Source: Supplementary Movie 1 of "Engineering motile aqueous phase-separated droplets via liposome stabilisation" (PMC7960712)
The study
The authors make cell-sized, all-aqueous emulsion droplets (dextran-rich droplets in a polyethylene glycol (PEG)-rich phase), use liposomes as the stabiliser, and test how the droplets respond to a polymer gradient. There are no living cells.

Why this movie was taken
It is one of several recordings in which water is added at one side of the chamber. The liposomes are mainly the anionic lipid DOPG, with 1.5 mol% PEGylated lipid and 1 mol% rhodamine-labelled lipid; the emulsion (0.10 mg/mL liposomes) stood for 1 h, then 50 µL of pure water was added, which creates a polymer gradient. Single panel, rhodamine fluorescence shown in grey: bright signal reports the liposomes, not the droplet contents, so uncoated droplet surface looks dark. The printed clock runs from 00:00 to 03:30 (apparently min:s); how 00:00 relates to the water addition is not stated. Scale bar 100 µm.

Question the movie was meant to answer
What happens, if anything, to the droplets and their liposome coating after water is added at one side, and does it depend on droplet size or position?

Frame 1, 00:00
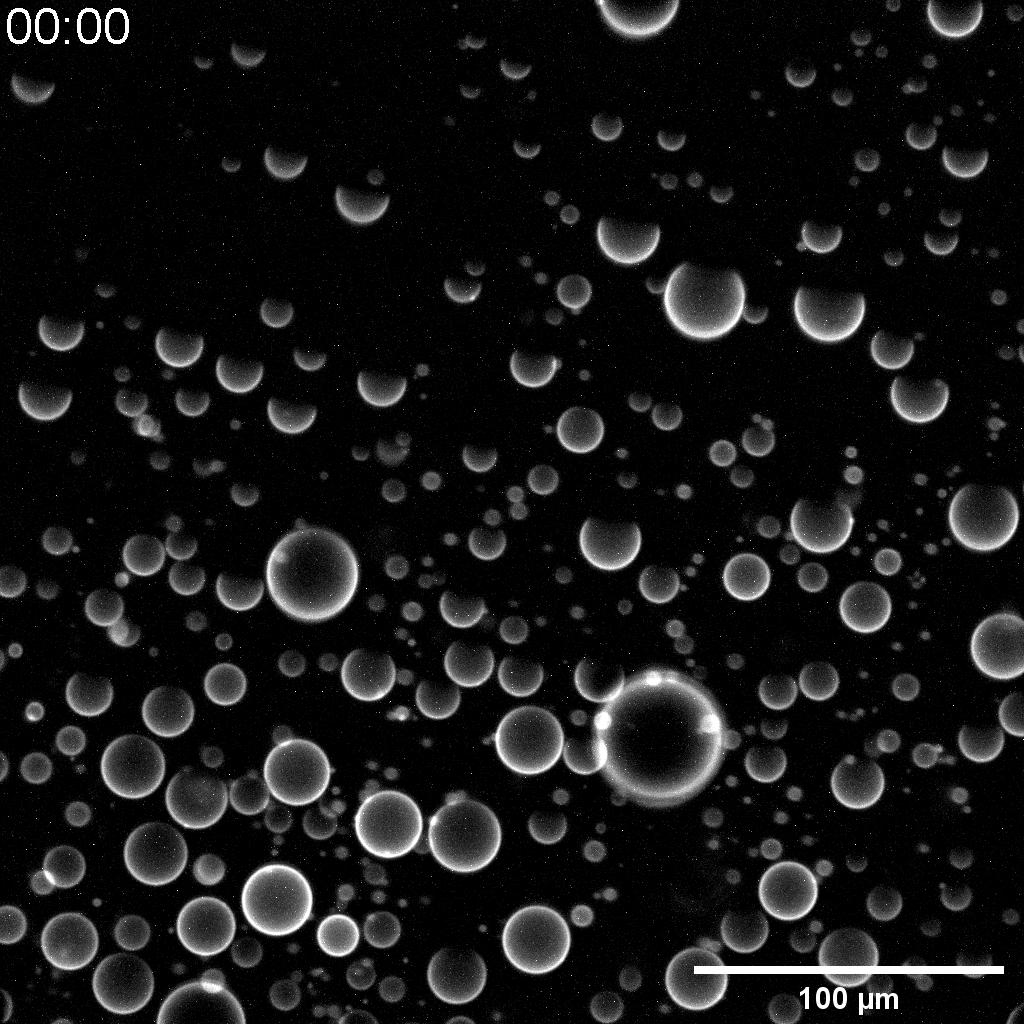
The droplets are cell-sized, dextran-rich compartments in a PEG-rich phase, and both phases are mostly water. Their interface has very low tension and is too wide for ordinary surfactants to hold well, so intact liposomes adsorb there as particles and hinder coalescence. The DOPG charge and PEG chains should keep the liposomes repelling one another rather than fusing, probably leaving a coat that can slide. Adding water at one side tests whether a polymer gradient can rearrange this coat.

The response is already under way at 00:00, so the starting state is not captured. Many droplets are polarised: their liposomes form a crescent or cup on one side, while the opposite pole is bare. The bare poles nearly all point the same way, which implies a shared external cue rather than random patches. Polarity is strongest at the end of the field those poles face and fades to mostly complete coats at the other, suggesting a front advancing from the bare-pole side, probably the water side. Position predicts polarity far better than size does. Two large droplets, about 30 and 40 µm across, do keep complete rings beside partly bare, smaller neighbours, but the 30 µm ring is already only about half as bright on the side where others are bare. Marangoni flow along the interface would sweep liposomes away from the diluted pole. Diffusiophoresis is a weaker candidate for the coat: particles that exclude PEG move toward lower PEG (PMC11194826), which here would be toward the bare side.

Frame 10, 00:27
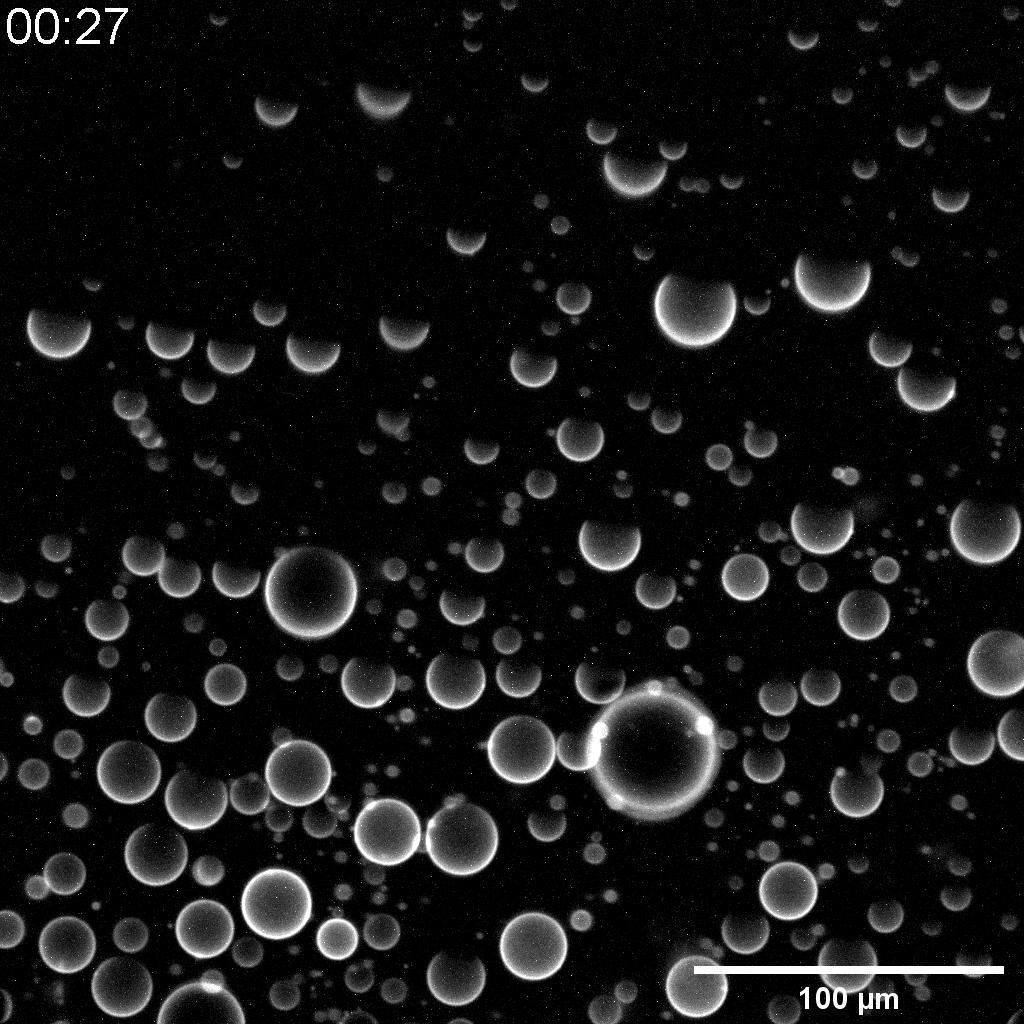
The polarised droplets now travel bare pole first, with their liposome cups trailing. Cups nearest the presumed water side advance about 17-33 µm in 27 s, while heavily coated droplets barely move or drift slightly backward. One cup passes a small neighbour that hardly moves, so uniform bulk flow cannot explain this, although local flow or height differences could contribute.

This favours Marangoni propulsion. Dextran-PEG tension falls as the mixture nears its critical point (PMC6465328), so dilution probably lowers it at the leading pole; the interface then flows rearward, sweeping liposomes back while the droplet moves toward water. A fuller coat probably resists that flow. Diffusiophoresis of the droplets themselves remains possible.

The front still advances: a mid-field droplet that had a complete coat opens a bare pole, and the 30 µm droplet's coat thins on that side. At least four pairs of cup-bearing droplets coalesce, and each product keeps a single cup with the same orientation; where measured, its size matches the combined volume. Bare poles probably remove the barrier to fusion, and the shared gradient probably maintains or restores polarity.

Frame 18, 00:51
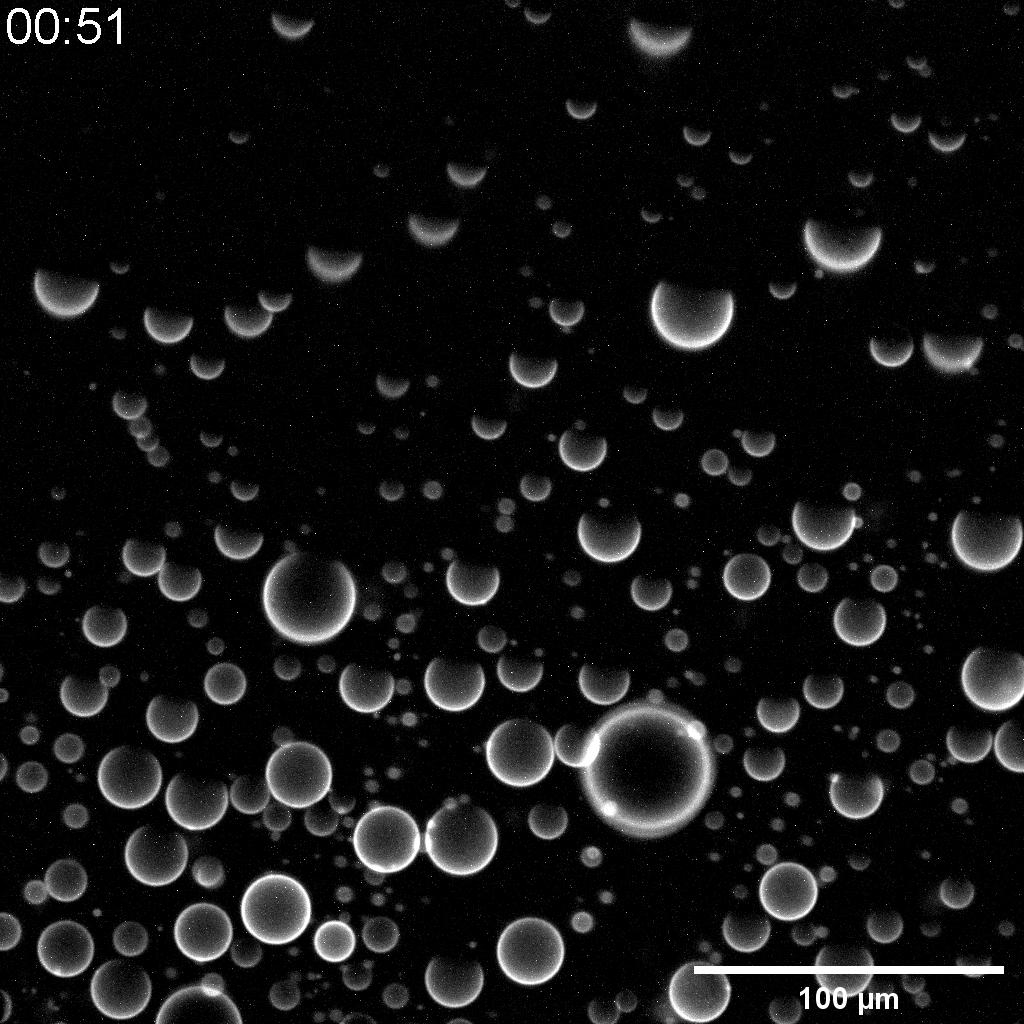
Propulsion strengthens in some droplets, while the polarising front keeps moving into the fully coated population. A leading cup advances about 45 µm in 24 s, speeding up from roughly 1.3 to 2 µm/s, perhaps as it enters a steeper gradient. Polarity alone does not set speed: a 26 µm polarised droplet stays almost still, and similar cups starting in one row advance anywhere from 5 to over 30 µm. Several fast cups blur, so they may sit or rise off the focal plane, where wall drag or flow differs.

The 30 µm droplet's thinned coat has now opened into a bare pole, so its polarisation was late but not prevented. The 40 µm droplet remains ringed and drifts backward about 6 µm. Beside one nearly stationary cup, a small coated particle slips rearward along the flank, consistent with Marangoni flow, though backward bulk flow is possible.

Another mid-field pair coalesces. The product first looks almost ringed, then clears a same-facing bare pole within about 3 s and widens it by 00:51, so the gradient actively re-forms the cup rather than the merged coats simply keeping their orientation.

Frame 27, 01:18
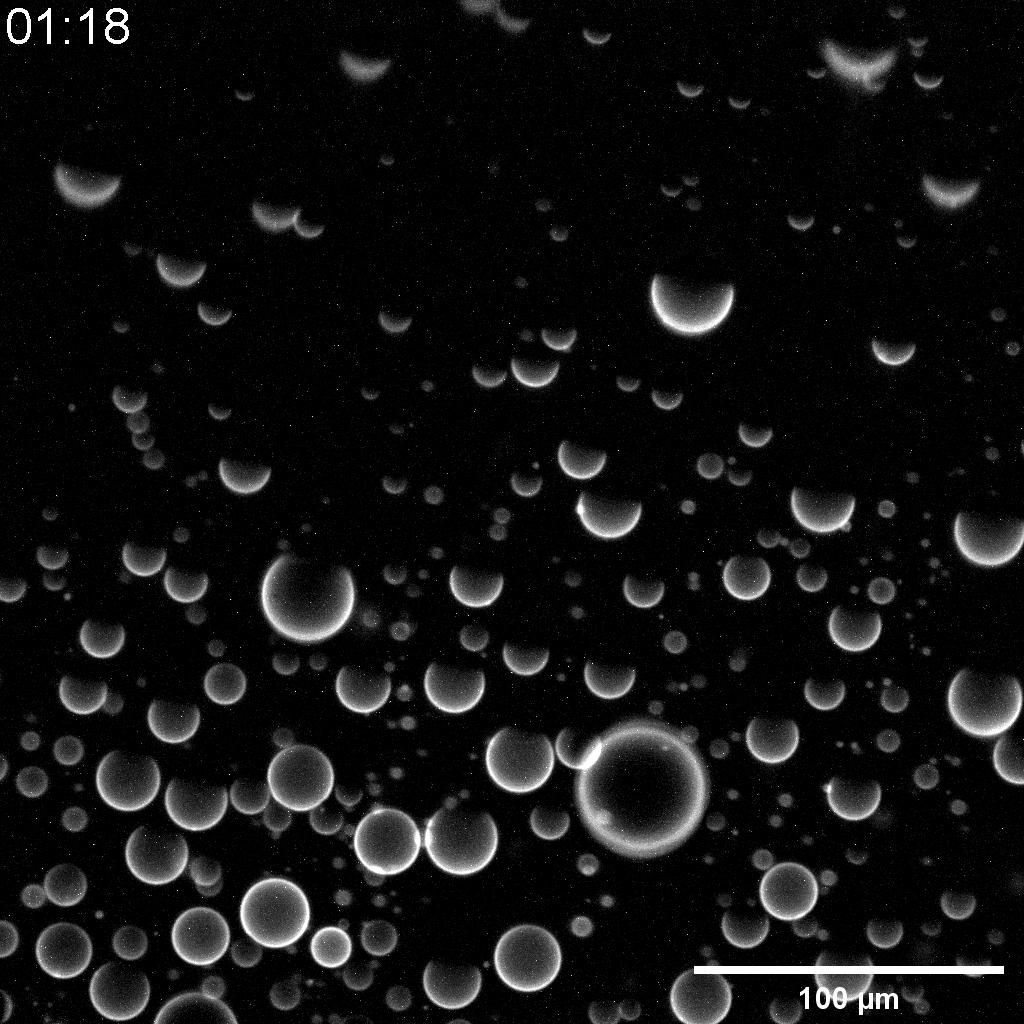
Propulsion accelerates where cups have travelled farthest toward the presumed water side: one covers about 64 µm in 27 s, rising from roughly 2 to 3 µm/s, perhaps in a steeper gradient. Fast cups blur as they advance, while sharp ones alongside, including the 26 µm droplet, move little. This strengthens the height explanation: leaving the wall plane may reduce drag or expose droplets to faster flow. Overtaking therefore excludes uniform drift, not flow that varies with height.

The large leading cup catches a small, slow one on its flank, which ends up at its rear and travels with it, consistent with Marangoni flow sweeping backward, though viscous drag could do the same. By about 01:15 this large cup also trails a very faint haze, the first sign that liposomes are leaving its rear pole.

Polarisation continues: a ringed droplet beside the 40 µm one opens a bare pole, and the 30 µm droplet's gap widens. The 40 µm droplet stays ringed, drifting back another 6-7 µm. At least three more pairs coalesce into single, same-facing cups, so polarity is present again soon after fusion.

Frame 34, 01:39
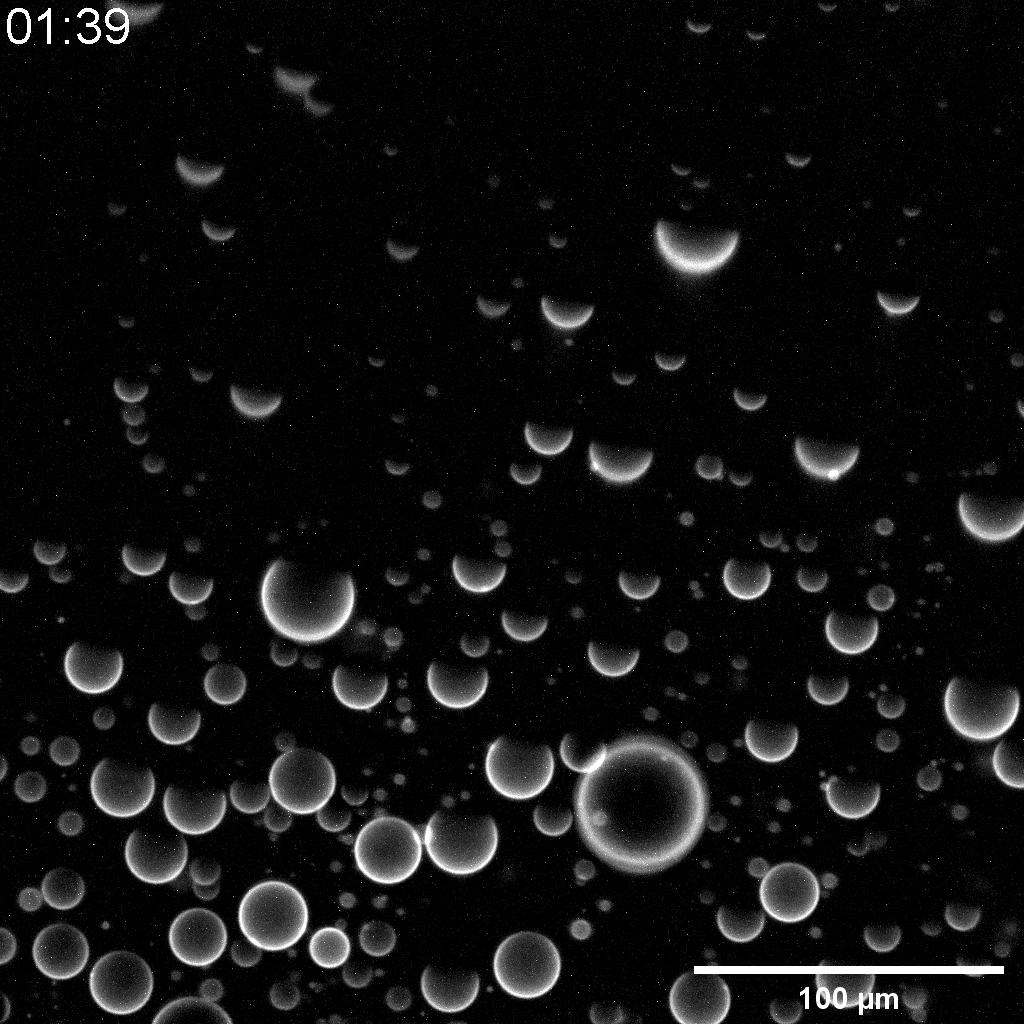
The 26 µm droplet, polarised but slow until now, finally propels itself: it covers about 18 µm in 21 s, accelerating from roughly 0.4 to 1.6 µm/s. Its cup was already formed, so polarity alone did not launch it; a steepening gradient or release from the wall probably did. Its sharp rim blurs as it accelerates, which favours lift-off, though not conclusively. Another large cup, moving at about 4 µm/s, trails a faint liposome haze before leaving the field, and a trace of haze appears behind the 26 µm droplet too.

On two other cups, each advancing about 17 µm, a bright adhering particle slides toward the rear: one reaches the rear pole, the other moves partway along the opposite flank. Marangoni flow would sweep both backward, but so would drag from forward motion.

Two more pairs coalesce into single, same-facing cups, while a different fast cup and its attached neighbour travel about 44 µm without fusing, so contact alone is insufficient. One mid-field droplet's bare pole widens, but several ringed droplets farther back stay closed, and the 40 µm one drifts back another 5 µm.

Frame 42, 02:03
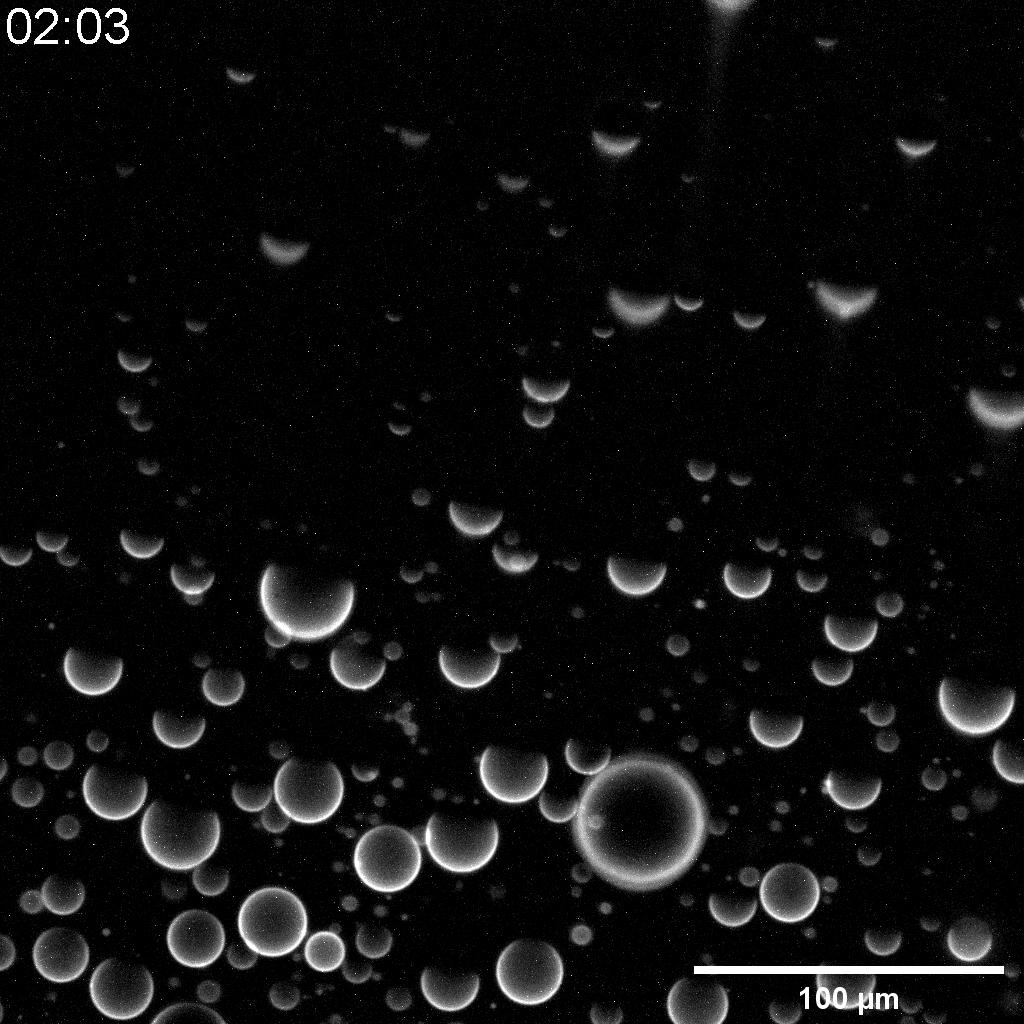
Coat loss from the fastest droplets becomes conspicuous. As the 26 µm droplet accelerates from about 2.4 to over 4 µm/s and exits toward the presumed water side, its liposome cup draws to a point at the rear and sheds a faint wake tens of micrometres long. A faint dark body stays visible ahead of the cap, so the bare droplet keeps excluding free liposomes while its coat contracts. Two other large cups, advancing about 34 and 50 µm, develop fainter tails. Rearward interfacial flow probably converges at the rear pole and ejects liposomes there; drag or weakening adsorption could contribute. Because the wake lags far behind, the droplet must outrun nearby fluid, which weakens the bulk-flow explanation.

Size now shows in the speeds: among droplets at a similar distance along the field, the larger ones generally travel farther, as Marangoni theory predicts. Position still matters, since the 30 µm droplet, farther back, barely moves despite its wide bare pole. The polarising front opens another ringed droplet, roughly 21 µm across, but the 40 µm one stays closed, its water-facing coat slowly fading, and drifts back another 5-6 µm. Two more pairs coalesce into single, same-facing cups.

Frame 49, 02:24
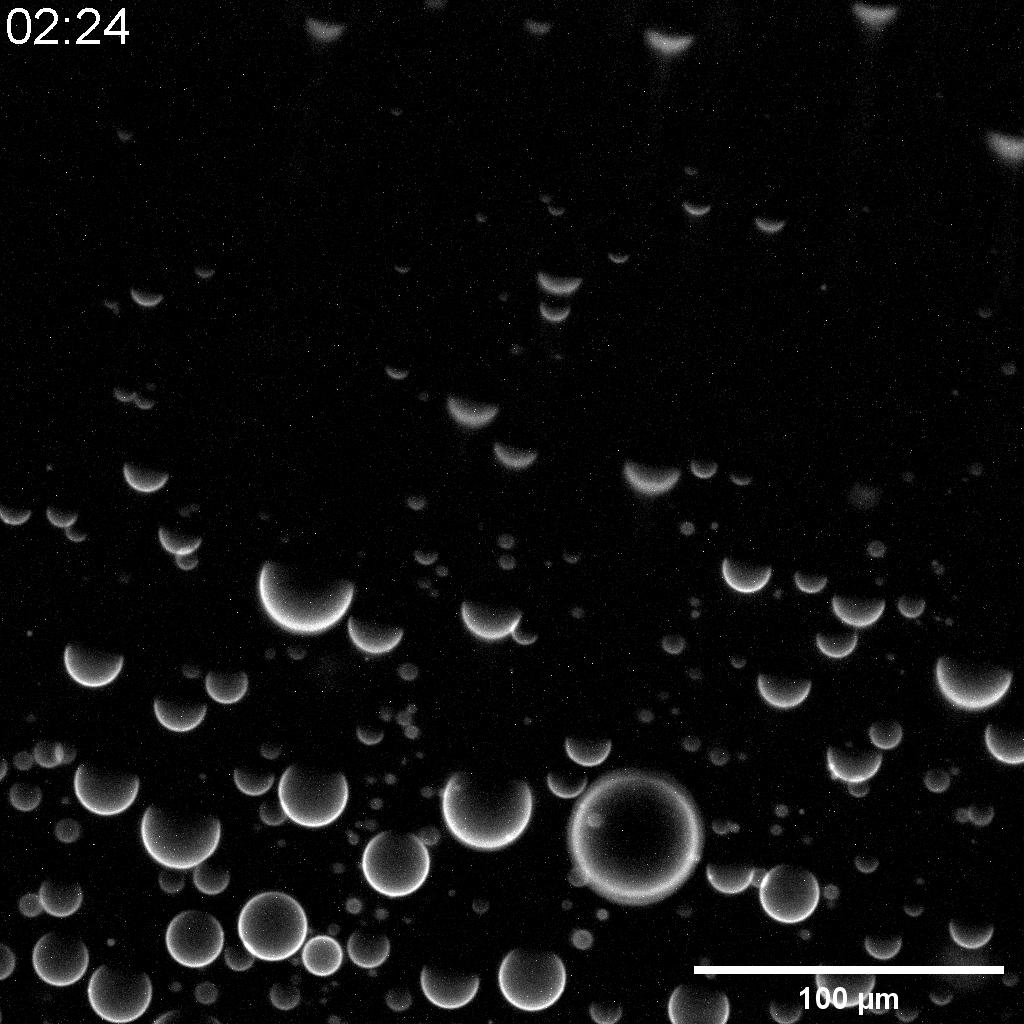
More droplets switch from slow, polarised states to fast propulsion. Two cups that were slower earlier each cover about 32-36 µm in 21 s, doubling their speed from roughly 1 to 2 µm/s as their sharp rims blur, again suggesting lift-off. The leading cups average about 4 µm/s, emptying the region near the presumed water side. Another cup overlaps small droplets in projection, then leaves them behind, which suggests they lie at different heights.

The polarising front opens brightly coated rings about 18-20 µm across, while one of about 13 µm, just as bright, stays closed, so size alone does not decide; coat density or local gradient probably matters. The 40 µm droplet remains ringed, but its water-facing coat dims from about 70 to 55% of the rear coat as it drifts back another 5 µm.

A cup about 22 µm wide drifts back until its coated rear meets a 23 µm neighbour's bare pole, and they coalesce into a droplet of about 28 µm, conserving volume. One bare surface may therefore suffice, though another pair in the same arrangement travels together unfused. The product shows a single cup within about 3 s, so its coat either rearranges quickly or keeps its orientation.

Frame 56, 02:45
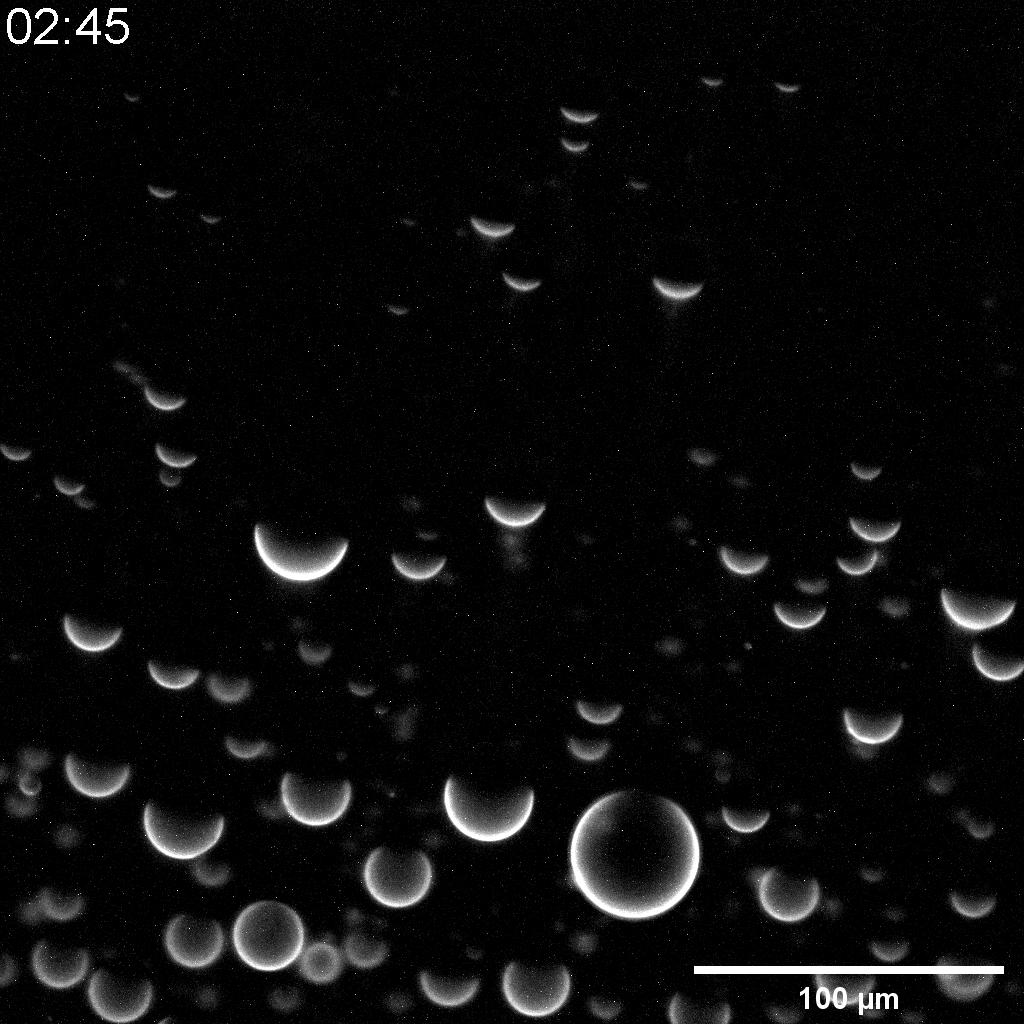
Lift-off now looks tied to fast propulsion. When the recording refocuses just before 02:45, the fast cups and the 40 µm droplet sharpen together, while many small, nearly stationary droplets blur. Large droplets have higher equators even when resting on the wall, but fast cups on droplets only about 15-19 µm across are sharp in that plane while stationary ones of similar size are not, so the fast ones have probably risen. Some advance about 60 µm in 21 s. Lower wall drag or faster flow at height could both contribute.

The 30 µm droplet finally launches: it covers about 17 µm, accelerating from roughly 0.2 to 1.8 µm/s as its rim blurs before the refocus, so large size did not prevent it. Another cup advances about 30 µm and passes over small neighbours: they look sharp at 02:42 while the cup is blurred, then blur once the focus moves up to the cup, so they lie below it.

The polarising front continues: several droplets farther back show wider bare poles. The 40 µm droplet's fading coat now leaves a narrow, nearly bare arc on its water-facing side, while it drifts back another 5 µm. The leading pair still travels unfused.

